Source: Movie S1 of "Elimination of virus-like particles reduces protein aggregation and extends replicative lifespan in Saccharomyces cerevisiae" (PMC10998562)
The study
The authors work with budding yeast (Saccharomyces cerevisiae) and ask how virus-like particles, made by the yeast's own Ty retrotransposons, relate to protein aggregates, protein quality control and replicative lifespan (the number of times a mother cell divides).

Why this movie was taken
To follow a virus-like particle protein in living cells during replicative ageing. Wild-type cells express Gag1-mCherry, a Ty1 Gag fragment (the main structural protein of the particles) fused to a red fluorescent protein. Exponentially growing cells were trapped in a microfluidic chip at 30 °C, without heat shock, and imaged once every hour for 25 hours (26 frames). Left panel: brightfield. Right panel: Gag1-mCherry (red) in the same field. Contrast and brightness were adjusted to the same levels throughout, so frames can be compared. No clock or scale bar is visible in the frames seen. Cells may bud, move or leave the field, so the identity of the followed cell should be checked from frame to frame.

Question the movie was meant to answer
Does the amount or distribution of Gag1-mCherry within a cell change as it ages, and if so, how?

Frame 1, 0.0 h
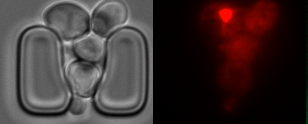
Budding yeast divide asymmetrically: a mother makes a limited number of daughters, keeping much of her age-associated damage while most daughters start young. Her genome carries Ty1 retrotransposons, whose Gag protein assembles in the cytoplasm into virus-like particles that package Ty1 RNA. Gag is also known from other work to gather with that RNA in larger cytoplasmic foci called retrosomes. Here a Gag1 fragment fused to mCherry reports where this protein is and roughly how much there is, and the experiment asks whether either changes as a mother ages between the chip's two pillars, which hold her while medium flow can carry daughters away.

At the start, one cell is wedged between the pillars, with a small bud or daughter in the narrow outlet below it, a smaller cell above it and two larger cells at the trap entrance. The wedged cell holds only weak, diffuse Gag1-mCherry, as expected if the protein is mostly dispersed or in assemblies too small to resolve. One entrance cell instead has concentrated it into a single intense focus, so age is probably not the only determinant, though its age is unknown. The small cell at the outlet shows a faint spot. Focus alone cannot distinguish ordered particles from a retrosome or misfolded aggregate.

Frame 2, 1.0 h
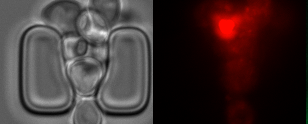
The wedged mother appears to be putting growth into her daughter while her own Gag1-mCherry stays weak and diffuse, with no large focus. The small cell at the outlet has become a much larger one pressed against her, which fits polarized bud growth within a yeast cell cycle of roughly 90 minutes, though hourly images cannot exclude replacement by a later bud. This daughter carries dispersed Gag1 around a darker round centre, probably a vacuole that excludes the protein. Her earlier faint spot is no longer distinct, so it was not evidently a lasting body.

Above, the cells have rearranged or divided, crowding the trap entrance. The single intense focus persists, larger and with a broader halo, at the trap-facing edge of the left entrance cell, where it meets a newly positioned neighbour; which cell owns it is uncertain. Its persistence suggests a stable assembly, probably moved with its host. Added Gag1 or coalescence could enlarge it, but saturation and a focal shift could too.

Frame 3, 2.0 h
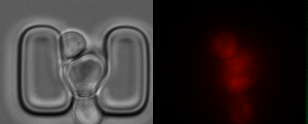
The wedged mother has stayed in place while most of her neighbours were lost, probably carried off by medium flow. The intense Gag1-mCherry focus vanished along with the crowd at the entrance, so departure of its host explains the loss better than disassembly of the focus. It evidently did not belong to the mother, and its fate can no longer be followed.

The mother's own Gag1 is now modestly brighter and more granular, with small weak puncta toward the outlet. This is unlikely to be glare, because the brightest neighbour is gone. She may be accumulating Gag1 or gathering it into small assemblies, but a focal shift could also sharpen such grains, and one hourly step is not yet an ageing trend.

The cell remaining above her carries similar diffuse Gag1 with a slight concentration near their contact. The cell at the outlet, either the earlier daughter or a newer bud, remains dim, with no large inherited focus.

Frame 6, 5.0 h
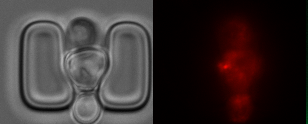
The mother now appears to concentrate some Gag1-mCherry into a compact focus beside her pillar-facing edge, with a fainter spot next to it. The rest of her cytoplasm is still weakly diffuse and no clearly brighter, which fits local clustering of existing protein better than a large rise in its amount. The focus was absent an hour earlier, so it formed or moved into the focal plane within that hour. Small Gag assemblies may have coalesced there, but one frame cannot separate a stable assembly from a passing cluster. The weak puncta near the outlet at 2 h did not persist as distinct bodies, so they were not the start of a steady trend.

She also kept dividing: the outlet cell was largely lost by 4 h, and by 5 h a large, round bud or daughter occupied the outlet, probably her next one. It carries dispersed Gag1 around a darker centre, slightly enriched toward her, but no comparable focus. The cell above moved and may have budded, though it is out of focus.

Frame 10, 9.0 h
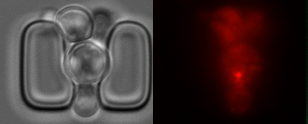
The mother now holds a recurring Gag1-mCherry focus, which favours an assembly lasting hours over the passing cluster that 5 h alone could not exclude. A compact spot appears in her every hour: central at 6 h, weaker at nearly the same place at 7 h, then bright and displaced toward the neck at 8 h and further at 9 h. One mobile body would explain this stepwise path, with its dimming at 7 h due to a shift in depth, but dissolution and reassembly between hourly images would fit too. Her diffuse Gag1 rises only by about a fifth from 5 to 9 h, so the protein is mainly being concentrated locally, perhaps alongside slow added synthesis.

She keeps budding, and by 9 h she is rounder than the wedge the trap first made of her. A small bud at 7 h is followed by a large outlet cell at 8 h and a smaller one, probably a newer bud, at 9 h. These cells carry dispersed Gag1 but no comparable focus, although hers lies near the neck. That fits mother retention, perhaps through slow diffusion of a large body, a narrow neck or organelle tethering. Passage into a daughter was not directly tested, and the body could still dissolve.

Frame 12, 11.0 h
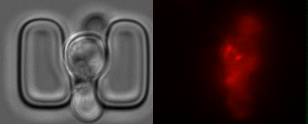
The mother's Gag1-mCherry has shifted from one dominant focus to several unequal ones. At 10 h her bright focus is gone, leaving faint puncta scattered through her cytoplasm, and her diffuse Gag1 is slightly brighter and more even than at 9 h, which would fit partial dispersal of the body. By 11 h she holds a compact central focus, an elongated cluster beside one pillar and a weaker patch near the neck, while the Gag1 between them is back at about its 9 h level. Small assemblies have probably clustered at several sites, drawing on dispersed protein and perhaps crowded around a vacuole. Alternatively, the old body broke up, or existing bodies moved back into focus.

She is still budding: a smaller bud had replaced the 9 h outlet cell by 10 h, and the outlet cell is larger at 11 h, with dispersed Gag1 and no comparable focus. The 9 h focus could also have passed unseen into the daughter that departed. What recurs in this mother is her tendency to form foci.

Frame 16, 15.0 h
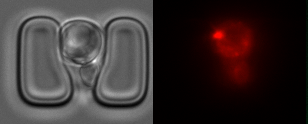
The mother has gone from several Gag1-mCherry assemblies to one dominant body. At 12 h she still holds a compact focus and an elongated cluster near one pillar; by 13 h a single intense focus sits at that side. Merging of smaller assemblies would explain this, though none was seen. The focus keeps nearly the same place in her, dims and loosens at 14 h, then is larger and brighter at 15 h. One persistent body that left focus at 14 h and later gained Gag1 is likely, although partial disassembly and regrowth is possible.

Her remaining Gag1 now rims a large dark centre, probably an enlarged vacuole confining cytoplasm and assemblies to the periphery. Vacuole enlargement is known in old mothers.

She continues budding: outlet cells are replaced by 13 h and again by 15 h, when she has shifted toward the entrance with a small probable bud. The 12 h outlet cell has weak puncta at its far end, so daughters are not free of small assemblies, but the dominant body lies away from the neck and stays with her.

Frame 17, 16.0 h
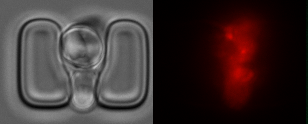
The mother's dominant Gag1-mCherry body has lost its prominence within an hour. A smaller, weaker focus now lies near her entrance-facing side, displaced from the old pillar-side position, and a second compact spot sits nearer her centre. The large body may have partly dispersed or split, or it may have turned to another depth with her. The trap walls stay equally sharp, so a focus change of the whole field is not the cause. Her Gag1 still surrounds a dark region, probably the vacuole, while an out-of-focus cell or bud at the entrance adds haze, so her brighter diffuse signal is not clear evidence of more protein.

The outlet is now filled by a much longer cell or two overlapping cells, fitting rapid bud growth. Diffuse Gag1 there is about one and a half times as bright as in the small bud an hour earlier, with a broad patch and curved band near the mother. This may be cytoplasm around a vacuole, but some assembled Gag1 could have passed through the neck.

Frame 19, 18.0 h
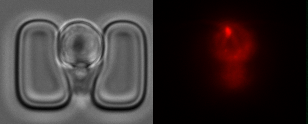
The mother has again concentrated Gag1-mCherry into one dominant body. The weak focus seen at 16 h near her entrance-facing side is elongated and no brighter at 17 h, then compact and much brighter at 18 h, in nearly the same part of the cell. This continuity suggests a persistent site where Gag1 collects. A body that turned out of focus and back would explain it, but it stayed weak for two hourly images while the trap walls remained sharp, so partial dispersal followed by regrowth or compaction is about as likely. The second 16 h spot is no longer prominent, leaving only weak puncta toward the neck; it may have dissolved, merged or left focus.

Her diffuse Gag1 rims dark regions, with thin tracts running from the focus, probably cytoplasm squeezed between lobes of a large vacuole. Such confinement could help hold the body at the periphery.

She has probably divided: the long outlet cell is replaced by a shorter one at 17 h, while the blurred outlet cell at 18 h carries only diffuse Gag1. The assembled Gag1 suspected there at 16 h cannot be traced, but the dominant body lies opposite the neck, consistent with retention.

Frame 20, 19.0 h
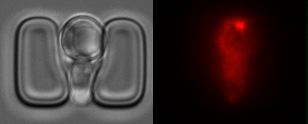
The mother keeps most of her assembled Gag1-mCherry in one dominant body, which now looks larger and rounder. It has moved sideways along her entrance-facing edge, still opposite the neck, so the same body probably shifted with her vacuole or with rotation of the cell. Incorporation of more Gag1, or of the weak neck-side puncta that are no longer distinct, could have enlarged it; focus and saturation prevent a firm estimate of growth.

Her diffuse Gag1 is now concentrated in a crescent along one side, while the other side is dim where brightfield shows a large rounded compartment, probably the vacuole. This supports the idea that the vacuole pushes cytoplasm and the body to the periphery.

The outlet cell, probably the same bud or daughter grown longer, fills the channel with stronger diffuse Gag1 and only a weak concentration at its far tip. Dispersed Gag1 is therefore present on both sides of the neck, through sharing or local synthesis, while the large body remains in the mother.

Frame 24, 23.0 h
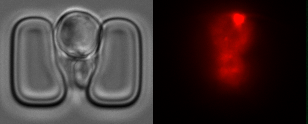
The mother is now building one persistent, growing Gag1-mCherry body. It is present every hour at her entrance-facing edge, opposite the neck, and its saturated area expands about two and a half times from 20 h to 23 h, with a pause at 22 h. Unlike the single step at 19 h, this sustained growth is hard to attribute to a focal shift and indicates net gain of Gag1, although saturation hides the true amount. Her diffuse Gag1 is not drained as the body grows. It brightens at 20–21 h, partly through haze from blurred cells near the entrance, and at 22–23 h is still level with 19 h or slightly above it. Continued synthesis is therefore probably feeding the body.

The body is wedge-shaped at 20 h and keeps a taper pointing inward, perhaps because it is deformable or clustered and moulded between vacuole and cortex. Weak puncta near the neck at 21–22 h and one more central at 23 h show that not all assembled Gag1 has joined it.

She is probably still dividing, with a long outlet cell at 22 h giving way to a smaller one at 23 h. The outlet cells are now about a quarter or more brighter than at 19 h. At 23 h two uneven bands of Gag1, one at the mother's contact and one inside the bud, probably trace cytoplasm around vacuoles. No body like hers is seen there, so the large assembly stays with her while dispersed Gag1 is abundant on both sides of the neck.

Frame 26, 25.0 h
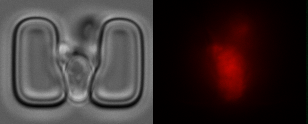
The ageing mother keeps her large Gag1-mCherry body at 24 h, then is gone from the trap by 25 h. At 24 h the saturated body is in the same place opposite the neck and slightly larger, with a curved extension probably following cytoplasm around the vacuole and a separate compact spot near the neck. At 25 h her whole outline is missing, so the body's disappearance is not evidence that it dissolved. She had become about a third wider than at the start, rounded, and sat high between the pillars, so flow probably dislodged her; lysis cannot be excluded. Growth with age is known in trapped mothers (PMC3493551). The small blurred cell above is unlikely to be her.

The outlet cell, probably her daughter, stays behind, so the two had separated or were pulled apart. At 24 h it held a saturated, soft-edged Gag1 patch facing her, as extensive as her own body, so daughters are not free of concentrated Gag1. By 25 h the patch has dimmed to mostly diffuse signal. It may have dispersed, turned out of focus or belonged partly to an overlapping cell. This cell is still about three times as bright as the first outlet cell, and with the mother gone her glare cannot explain that. In this one lineage Gag1 became both more concentrated in the mother and more abundant-looking in mother and daughters, although saturation and missing age-matched controls limit firmer conclusions.

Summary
Budding yeast age asymmetrically: a mother makes successive daughters and tends to keep damaged or aggregated material. Ty1 Gag normally assembles into virus-like particles in her cytoplasm, and Gag1-mCherry reports where this fragment gathers. At 0 h the trapped mother held weak, dispersed Gag1. She formed a compact focus at 5 h, and foci recurred at 6–9 h, were lost at 10 h and reappeared at several sites at 11–12 h. One body dominated from 13 h, weakened at 16–17 h through movement or partial dispersal, and was bright again at 18 h. Its saturated area grew about two and a half times from 20 to 23 h, and it was still present at 24 h. Merging of small assemblies and recruitment of dispersed Gag1 probably built it. Her diffuse Gag1 also rose, to roughly twice its starting brightness, and the outlet cells brightened two- to threefold over the series. Outlet cells were repeatedly replaced, showing continued budding. They carried mostly diffuse Gag1, with broad patches at 16 and 24 h, but no lasting body was followed in them. Late in the series the mother's body lay opposite the neck, beside what is probably an enlarged vacuole. She had become about a third wider. By 25 h she was gone, probably washed out, so her lifespan and the body's fate are unknown.

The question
The movie answers yes for distribution and probably for amount, in one lineage. Gag1 is dispersed at 0 h, forms a small focus at 5 h and a dominant body by 13–15 h, which recurs at 18 h and enlarges at 20–24 h. The change is not steady, as 7, 10 and 16–17 h show. Gag1 within the body almost certainly increases. Her diffuse signal also rises in uneven steps, mostly by 9–10 h, and was lowest when crowding neighbours cast most haze, so haze alone does not explain the rise. Saturation, a single focal plane, cell thickness and unknown display scaling still prevent measurement of total Gag1. Ageing is a plausible driver, but time in the trap is not separated from it: new outlet cells brighten as well, whether by inheritance from an older mother or by expression rising in all cells. Hourly images leave identity inferred. Frame 25 h shows loss of the mother, not dissolution of the body.

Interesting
First, an entrance cell already had an intense focus at 0–1 h. Age may not be the only trigger; it could be an old cell, or a young one with unusually high Gag1. The focus is clear, its cause unknown. Bud-scar staining with single-cell Gag1 levels would test this.

Second, early foci came and went before one body lasted, suggesting a shift from reversible clusters to a stable assembly. The age-associated Hsp104 deposit behaves similarly: most unstressed mothers form it after three or four buds, it may dissolve at first and then persists in the mother (PMC4635334). Whether Gag1 joins that deposit is not shown here. Confidence is low to moderate because movement in depth could mimic loss. Minute-scale z-stacks, photobleaching recovery, an Hsp104 marker and correlative electron microscopy would test exchange and content.

Third, the late body sat at the periphery, opposite the neck, beside a probable enlarged vacuole. Confinement or tethering there could aid retention, but bright patches in outlet cells at 16 and 24 h mean exclusion from daughters is not complete or not proven. Its position is fairly certain, the mechanism a guess. A vacuole-membrane marker, with mutants altering vacuole size or tethering, would test whether position controls inheritance. Following daughters of young and old mothers side by side would show whether their rising Gag1 comes from inheritance or time on the chip.

